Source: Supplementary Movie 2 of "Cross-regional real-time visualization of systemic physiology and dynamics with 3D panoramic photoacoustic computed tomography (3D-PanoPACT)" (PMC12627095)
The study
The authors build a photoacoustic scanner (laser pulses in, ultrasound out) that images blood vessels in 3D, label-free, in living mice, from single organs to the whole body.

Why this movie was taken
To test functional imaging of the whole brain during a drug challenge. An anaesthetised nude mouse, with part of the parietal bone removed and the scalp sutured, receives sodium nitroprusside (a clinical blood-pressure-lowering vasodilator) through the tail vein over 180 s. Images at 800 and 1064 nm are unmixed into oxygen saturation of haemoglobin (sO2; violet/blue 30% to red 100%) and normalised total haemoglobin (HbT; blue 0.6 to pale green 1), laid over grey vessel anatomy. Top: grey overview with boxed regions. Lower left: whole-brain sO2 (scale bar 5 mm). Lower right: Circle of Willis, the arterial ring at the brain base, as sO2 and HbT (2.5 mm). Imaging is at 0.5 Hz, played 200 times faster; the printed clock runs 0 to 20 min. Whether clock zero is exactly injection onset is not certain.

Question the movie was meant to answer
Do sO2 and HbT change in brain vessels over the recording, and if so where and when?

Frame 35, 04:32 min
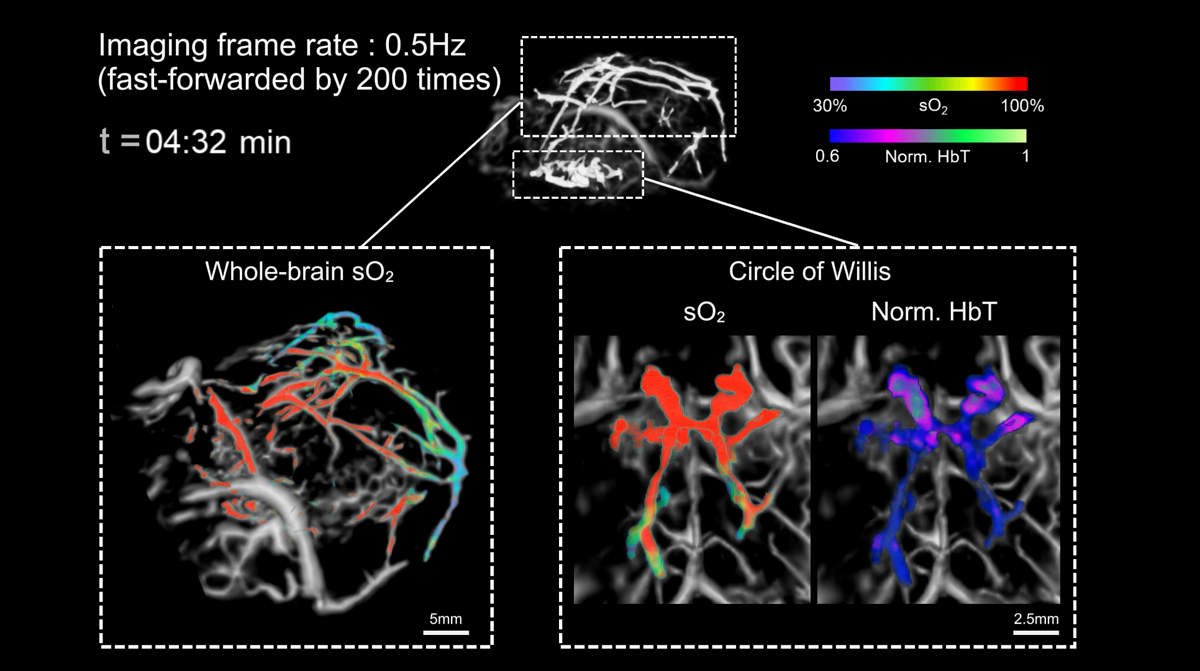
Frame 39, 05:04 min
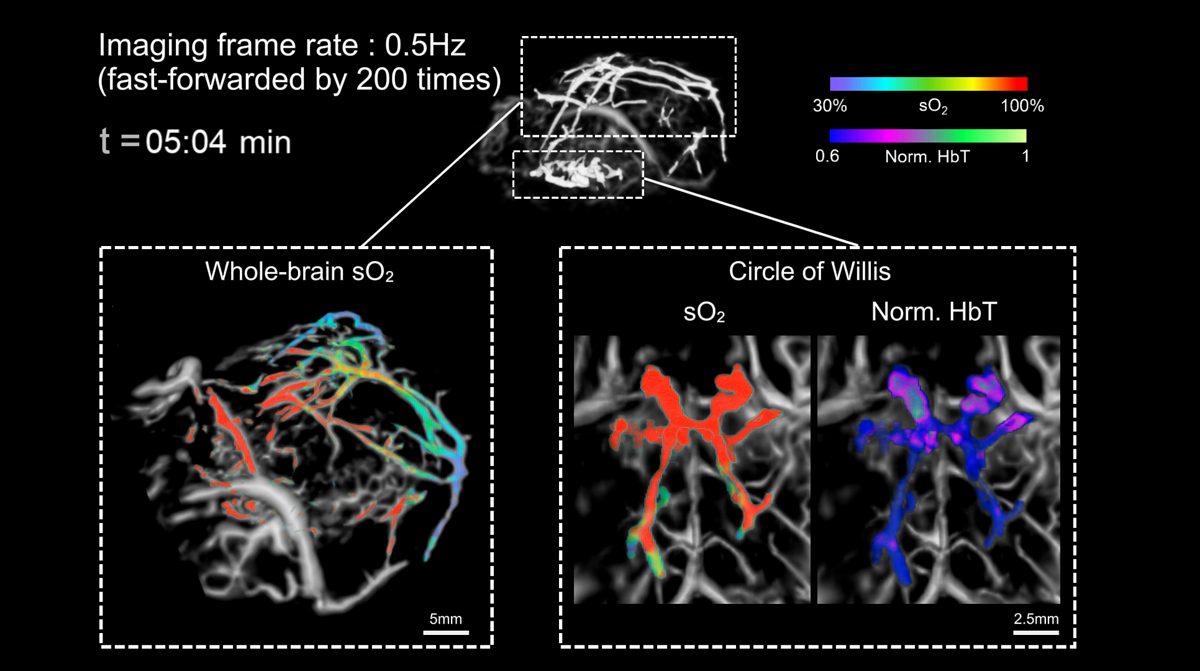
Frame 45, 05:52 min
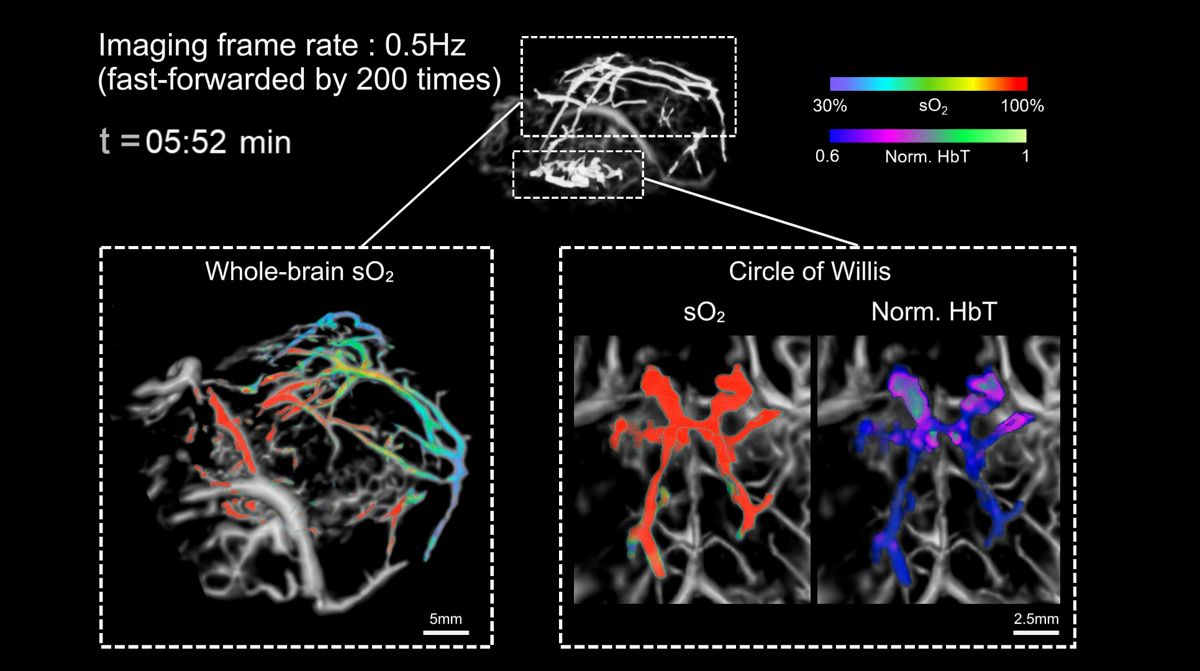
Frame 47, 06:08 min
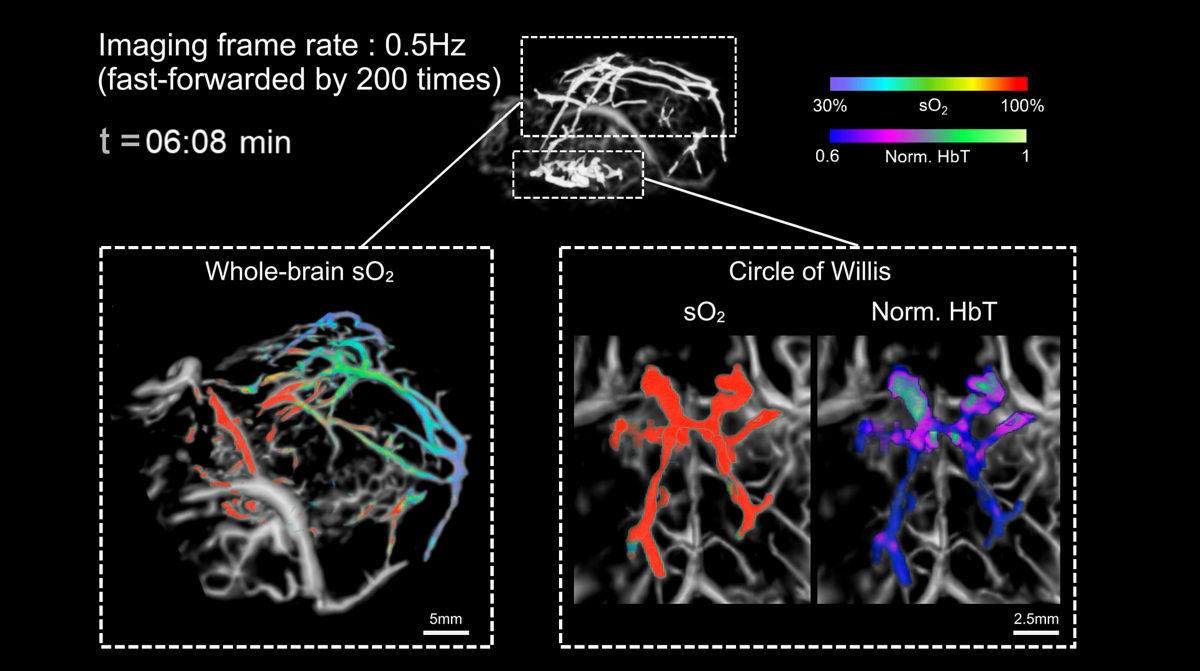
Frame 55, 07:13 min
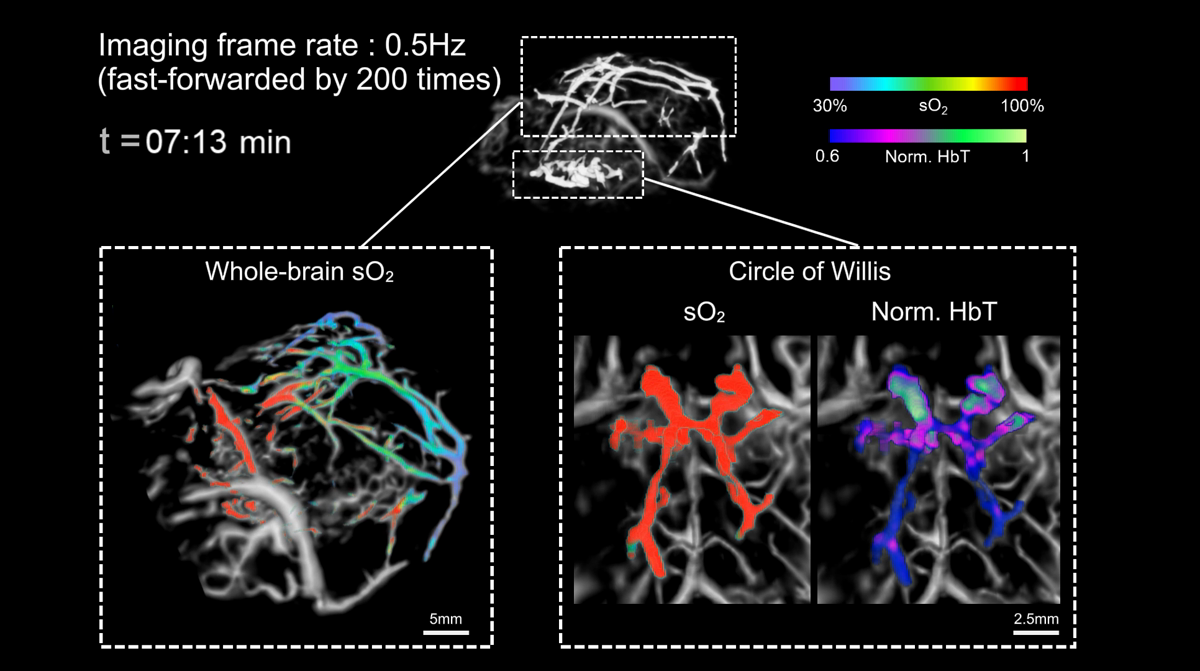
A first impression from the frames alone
The arterial ring regains oxygen and haemoglobin while superficial vessels lose more oxygen, with the sharpest change in the same step. Seen: by 05:52-06:08 the Circle's limbs return to near 100% sO2 and HbT rises by about 0.03-0.05 in most upper segments, while the crown trunk drops from about 75% to 58% and stays there for about two minutes. Established: blood crosses a mouse brain in seconds, so transit delay cannot explain minutes of opposite trends. Inference: basal arteries may stay wide while microvessels narrow or flow is shunted, so a full ring does not mean perfused tissue. Alternatively, deep readings could be coupled to surface blood. Near-isosbestic absorption at 800 nm should make surface oxygenation bias deep sO2 (through 1064 nm) more than HbT, so the HbT jump is harder to dismiss as crosstalk, although HbT here is unmixed from both wavelengths.

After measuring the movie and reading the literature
Mismatched panel clocks fake opposite brain oxygen trends
In this one-mouse movie, base-of-brain arteries seem to regain oxygen and blood while surface veins still lose oxygen, but the whole-brain panel runs about 1.6 to 1.7 times slower than the paper's own curves for six of six veins, and on a common clock the vessels mostly fall and recover together.

Two tests the claim needs could not be run: raw 800/1064 nm volumes were unavailable, and only one animal is shown.

A basal arterial ring that refills while surface veins keep desaturating would suggest that a full ring need not mean perfused tissue. On its printed clock the movie shows this. Around 06:08 all seven venous regions fall by 2-20 points of sO2, while the ring's posterior limbs regain their last 2-3 points and HbT rises in five of six segments (by 0.01-0.06) and falls in one. The pixel reading is largely right.

The biological reading is not. The two panels do not share a clock. Fig. 4d puts the venous dip at about 240-330 s, with recovery from about 390 s; the movie shows it at 370-540 s, recovering by 610-650 s. I fitted one time-stretch per vessel. All six plotted veins gave 1.60-1.71, while unstretched correlations ran from -0.40 to 0.26. The Circle gave about 1 for PCoA sO2 and ACA HbT, so its panel keeps the clock. Refresh rates agree: about 20 s for the Circle, 35 s for the whole brain. A check without fitting also agrees: Fig. 4b, labelled 290 s, pairs a green crown with low PCoA oxygen, but the movie at 04:40 pairs that ring sO2 with a red crown.

As shown, 0 of 35 vein-by-Circle pairs (PCoA sO2, ACA and MCA HbT) move together (r > 0.3). After undoing a 1.6 stretch, 35 of 35 do, with 4-8 s residual lag against PCoA sO2. That shared dip is what the authors report, and the venous part fits earlier mouse work where nitroprusside widened large vessels, narrowed microvessels and lowered venous oxygen (PMC9110749).

Measurements against me: PCoA HbT does not match its figure curve, MCA HbT matches weakly, and MCA sO2 is flat in my region, so the Circle clock rests on two of five non-flat curves. Right PCoA HbT stays opposite to the veins after alignment (-0.71 to -0.87). CRV and LHV dip less in my regions than in the figure, so vessel identity is approximate. Stretch and lag partly trade off. Fig. 4's HbT maps conflict with its own curves, so a mistimed figure is unlikely but not excluded.

Seen: the mismatch. Inferred: its cause, probably about 35 samples covering the first 12 min spread over 20. Movie 5 had an admitted desynchronisation. Whether surface blood biases the shared deep dip, and whether HbT steps at frames 12, 47 and 83 are display scaling, is untested.

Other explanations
Movie clock right, figure timing wrong: ~4%. For: Fig. 4 is not error-free; its HbT map is greener at 290 s than at 1 s, whereas ACA and MCA HbT curves in 4e are lowest near 290 s. Against: text, Fig. 4b and six vein plots agree on ~300 s, and the movie panel has the odd refresh rate.
Real basal filling with microvessel narrowing or shunting as cause of the opposition: ~2%. Against: opposition vanishes on a common clock. For something smaller: right PCoA HbT alone (1 of 6 HbT segments) moves opposite to the veins after alignment; unexplained, does not match Fig. 4e, and could be display scaling or noise (range only 0.06).
Constant lag of the panel: same artefact class; 170-205 s gives r 0.83-0.92, worse than stretch.
Deep readings coupled to surface blood: ~1% as cause of OPPOSITE trends. After alignment Circle sO2 and upper-segment HbT dip with surface vein sO2, so crosstalk could contribute to the SHARED dip; untested, needs raw amplitudes.
Block-wise HbT rescaling (steps at frames 12, 47, 83): may explain the abruptness at 06:08; unproven. Fig. 4e spreads that rise over ~360-430 s.

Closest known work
PMC12627095 (opened; source): same experiment; venous and Circle sO2 dips coincide, contradicting the finding.
PMC9110749 (opened): nearest independent paper. Nitroprusside in mice lowers pressure from 80 to 30 mmHg, widens major cortical vessels (peak 2.5 min), narrows microvessels, lowers venous and tissue oxygenation with raised extraction. Same: drug, species, wide large vessels with poor oxygenation. Differs: cortex only, no Circle of Willis, no opposite-sign step.
PMC4685318, PMC3620086 (not opened): oxygen-metabolic photoacoustic microscopy; human nitroprusside headache study. No such claim in the openings.
What is left as new: no biology; only that Movie 2's two panels are out of step, which I did not see stated in the passages read.

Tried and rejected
- Noise, drift or compression as cause of the 06:08 step: rejected.
- Pure lag instead of stretch: fits worse.
- Late TS drop (~1090 s) as independent proof of stretch: matches the figure's ~690-700 s dip times 1.6, but the figure also falls at its end; not decisive.
- Extending the clock test to PCoA HbT (r 0.25 left, 0.51 right) and MCA sO2 (flat): failed or untestable; MCA HbT weak.
- Mean HbT by hue over the whole mask: uninformative, replaced by per-segment RGB matching.
- Movie 5 left/right frame-change test (r 0.95): does not address its old fault; not used.

